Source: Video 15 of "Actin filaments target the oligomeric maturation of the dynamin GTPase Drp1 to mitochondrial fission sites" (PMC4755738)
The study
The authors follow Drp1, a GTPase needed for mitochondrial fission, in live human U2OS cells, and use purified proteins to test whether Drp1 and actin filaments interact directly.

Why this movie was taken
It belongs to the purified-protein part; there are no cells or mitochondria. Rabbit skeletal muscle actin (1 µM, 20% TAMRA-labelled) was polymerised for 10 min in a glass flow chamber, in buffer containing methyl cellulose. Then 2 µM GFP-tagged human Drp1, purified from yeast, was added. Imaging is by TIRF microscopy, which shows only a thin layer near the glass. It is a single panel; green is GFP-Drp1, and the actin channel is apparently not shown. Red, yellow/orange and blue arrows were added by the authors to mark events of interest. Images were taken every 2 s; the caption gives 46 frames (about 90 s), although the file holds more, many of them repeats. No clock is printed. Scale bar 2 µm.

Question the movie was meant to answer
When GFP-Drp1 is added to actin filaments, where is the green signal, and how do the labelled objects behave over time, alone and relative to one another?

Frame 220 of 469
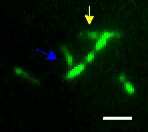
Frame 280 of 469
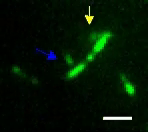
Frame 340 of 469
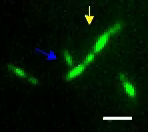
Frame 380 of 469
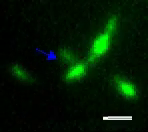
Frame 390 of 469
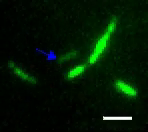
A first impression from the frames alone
Crossing filaments hold a nearly fixed steep angle, and the short one is recaptured at about the same site and angle. Before contact these filaments swing by tens of degrees per 2 s. From about 220 to 370 the short filament stays roughly perpendicular to the end segment, with its near end at about the same place. Around 390-397 it is separated and rotated, yet at 410-436 it is again at a similar site and steep angle. The upper filament keeps a similar crossing direction over about 212-331. Known: depletion attraction favours parallel contact, so a lasting steep angle is not what crowding alone predicts. Inference: a Drp1 oligomer or cluster may act as an angle-constraining crosslink, or as a preferred docking site at the shoulder of a Drp1-rich segment. Attachment of the outer parts to the glass, or caging in viscous methyl cellulose, could also hold the angle.

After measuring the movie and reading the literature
Filament's steady angle matches neighbours touching nothing
A short Drp1-coated actin filament does stand end-on against a bigger one at an almost fixed steep angle and returns after turning round, but two other objects not touching that bundle are just as still, and one of them starts and stops swinging at the same moments, so Drp1 holding a set angle is not needed to explain it.

What cannot be tested here comes first: there is one docked filament, no actin channel, no Drp1-free movie and no view of the glass. Cause is therefore inferred.

What is seen: a short Drp1-coated filament stands against the inner end of a bright Drp1-rich bundle. After removing repeated frames, a line model gives 112.7±1.8° over 16 images (~32 s), 76° to the bundle, with its near end fixed to 0.04 µm. After three images of turning it docks again at 112.6±4.9°, about 0.1 µm away, for three images, then bundles. So the observation holds for 1 of 2 crossing filaments; the upper one's direction wanders by some 30°.

The proposed cause, a Drp1 crosslink or docking site that sets the angle, is not supported. In the same 16 images, 2 of 2 objects that do not touch the bundle are as steady: 148.8±1.3° and 121.9±2.3°. The second of them, at the right, swings earlier, falls still within about one image of the short filament's locking, and starts turning again within about one image of its release. Image 38, at the release, is out of focus, so something may have disturbed the whole field. That is two matching transitions in one object, so chance is possible, and the upper filament kept moving meanwhile.

The short filament's centre also barely moves while it turns: rms 0.86 px over a ~180° turn, against 2.6-6.4 px in windows before docking. Injected synthetic filaments show the fit does not create this. A rod held at that distance can touch a thick bundle only steeply and at one place, so returning there needs no special site. Against this, its pivot was not at the middle earlier. Before the lock, its end was already within ~0.2 µm of the contact while the angle swept 23-78°.

Other movies: 0 of 2 repeat it. Video 14 zips parallel; Video 13 has a ~7 s contact that ends without bundling. Both use less Drp1.

The event is in the source paper: Fig. 8F's legend describes end-binding for ~50 s, release, flip, binding by the opposite end and bundling. Fig. 8 supplement 1 holds only bulk assays. What I add is the angle, the stationary centre and the neighbour control, which make it more ordinary. Nearest other work opened: Vps1 bundling, methyl cellulose bundling, variable alpha-actinin angles.

I give an angle-setting Drp1 junction about 6%. Many crossings, each scored against untouched neighbours in the same images, would decide it.

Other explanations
1. Angle-setting Drp1 crosslink, ~0.06. For: narrow docked angle (16 images) and similar angle after re-docking (3 images). Against: equal stillness in 2 of 2 other objects, shared lock and release times (1 object, 2 transitions), free swing while the end was near the contact, 1 of 2 crossings not fixed.
2. Flexible end-to-side Drp1 attachment (the authors' 'end-bound') with nothing but viscous drag on the rest, ~0.17. For: near end fixed to 0.04 µm, later bundling. Against: drag alone does not explain 32 s at SD 1.8° after swings of tens of degrees in 2 s, nor the fixed centre in release.
3. Image artefact, ~0.03. Repeats removed, injected filaments recovered, bright segment stable. The defocus at image 38 affects one image.
4. Different filaments before and after image 38, or a fold, ~0.04. Similar length and smooth rotation argue against.
Separate point, not excluded: methyl cellulose alone could cause the final bundling; 0.5% was used and actin (9.5 µM) bundles above 0.2%.

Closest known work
PMC4755738 (source; passages and figures opened): the same event, as end-on docking, release, flip, rebinding, bundling. Left as new here: the angle numbers, the stationary centre and the matching stillness of neighbours, all of which make the event more ordinary.
PMC4386032 (passages opened): yeast dynamin Vps1 bundles and crosslinks actin, by EM, viscometry and sedimentation; same protein family, no live docking or angle in the passages read.
PMC2443286 (passages opened): methyl cellulose above 0.2% bundles actin alone and is elastic; no single-filament angles in the passages read.
PMC10046292 (review, passages opened): alpha-actinin crosslinks at variable angles clustered near 60, 90, 120°, filamin makes orthogonal networks; the known kind an angle-setting crosslink would join.
PMC9127447 (dynamin-2) and PMC9479110 (fascin, filament length): search abstracts only, not opened.

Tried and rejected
Thresholded-blob and ridge angles failed for images 12-13 and 38-40; replaced by a line model. The left-filament control was redone with the same line model and holds. 'Pinned at its middle throughout' rejected: before docking the best pivot is off-centre or absent. Upper filament tracing is rough, residuals up to 3.7 px. Angle tracking of the bundle: inconclusive. Brightness along the filament as proof of the flip: weak. My first statement that Video 13 had no contacts was wrong; there is a ~7 s one. Literature searches found no direct precedent for end-on pivoting before bundling.

